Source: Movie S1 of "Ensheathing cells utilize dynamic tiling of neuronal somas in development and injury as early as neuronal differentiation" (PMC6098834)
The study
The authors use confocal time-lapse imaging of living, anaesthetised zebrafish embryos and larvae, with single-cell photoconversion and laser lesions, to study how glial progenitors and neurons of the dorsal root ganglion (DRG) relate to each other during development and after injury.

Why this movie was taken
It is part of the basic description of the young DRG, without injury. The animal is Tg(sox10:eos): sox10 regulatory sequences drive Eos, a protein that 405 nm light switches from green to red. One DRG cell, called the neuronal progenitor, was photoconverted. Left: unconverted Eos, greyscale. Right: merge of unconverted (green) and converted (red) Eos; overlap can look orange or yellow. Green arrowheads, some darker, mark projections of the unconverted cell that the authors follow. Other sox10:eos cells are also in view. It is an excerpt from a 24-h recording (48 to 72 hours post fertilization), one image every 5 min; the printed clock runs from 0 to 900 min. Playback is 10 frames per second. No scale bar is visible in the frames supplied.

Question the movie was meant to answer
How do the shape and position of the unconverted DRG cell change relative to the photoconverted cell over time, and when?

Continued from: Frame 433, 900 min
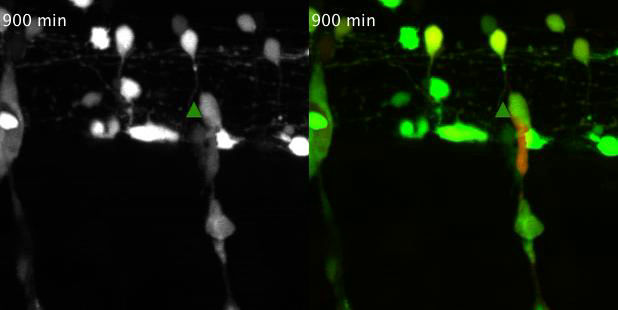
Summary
The young DRG pairs a sensory neuron progenitor with a cell that is probably a glial progenitor; such glia later ensheathe sensory somata. At 0 min the converted progenitor lies dorsally and the unconverted cell caps its ventral pole. Up to about 490 min the unconverted cell only probes: a narrow band on one flank reaches just above mid-height by about 290 min, rises and slips back. From 500 min it holds as a column, reaching the dorsal shoulder by 620-650 min. A much thinner unconverted edge lines the second flank at 475-530 and about 570-680 min, then is lost. From about 750 min the progenitor's soma slides ventrally while the unconverted tip holds its level, so a crescent (815 min) becomes a dorsal cap (840-900 min). Adhesion and cytoskeletal force probably drive this sliding; neither is visible.

A converted dorsal process, present from 340-405 min and longer by 650-700 min, is probably the central axon; in other zebrafish DRGs the pioneer axon grows dorsally into the cord at 50-72 hpf, with glia lagging behind its growth cone [PMC5397050]. Converted Eos in a ventral thread suggests a peripheral axon, along which a probable Schwann-lineage cell sits. Around this slow pair, oligodendrocyte progenitor-like cells extend processes, shift their bodies in jumps and reverse, sometimes overlapping the junction.

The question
The movie answers partly: the change in position is clear, the form of the contact less so. The unconverted cell goes from a ventral, elongated cap (0 and 210 min), to a one-sided extension (500 min), to a column curving over the dorsal shoulder (650 min), to a crescent (815 min), to a compact oval dorsal to the progenitor (900 min). The progenitor's dorsal edge descends about one soma length between roughly 750 and 900 min, relative to a dorsal neuron. The authors' darker arrowhead climbs when the second-flank edge appears (465-490 min), and the two become one from 825 min, suggesting that they see projections meet. A two-sided embrace is supported for parts of 475-680 min, but I could not resolve a closed wrap; overlapping neighbours, a neuronal process nearby and flattened depth limit this. Rotation of the pair could contribute. In the authors' recording of a DRG without injury of its own at 72-96 hpf, a cell caps the soma dorsally in a similar way and keeps its place for hours, so the final arrangement here may be an early ensheathing one.

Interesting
The progenitor's soma appears to flow into its own ventral process as the unconverted cell gathers dorsally (750-865 min). The neuron may translocate actively or be displaced. I am fairly confident of the exchange, not its cause. Three-dimensional imaging with membrane and nuclear markers, then ablating the unconverted cell beforehand, would test this.

The probable Schwann-lineage cell keeps its place on the converted thread while cycling through pear, ragged and rounded shapes (595-900 min). It may be anchored to the axon while surveying it. Confidence is moderate, because its identity is inferred. A Schwann-lineage reporter and axon severing would help.

A ventral-cord cell blebs and becomes rings and droplets (495-520 min), which shrink by 595 min. This could be developmental death with clearance, but a vacuole-filled phagocyte is possible. Confidence is low to moderate. Annexin V or a caspase reporter, combined with microglial and oligodendrocyte-lineage labels, would distinguish these.

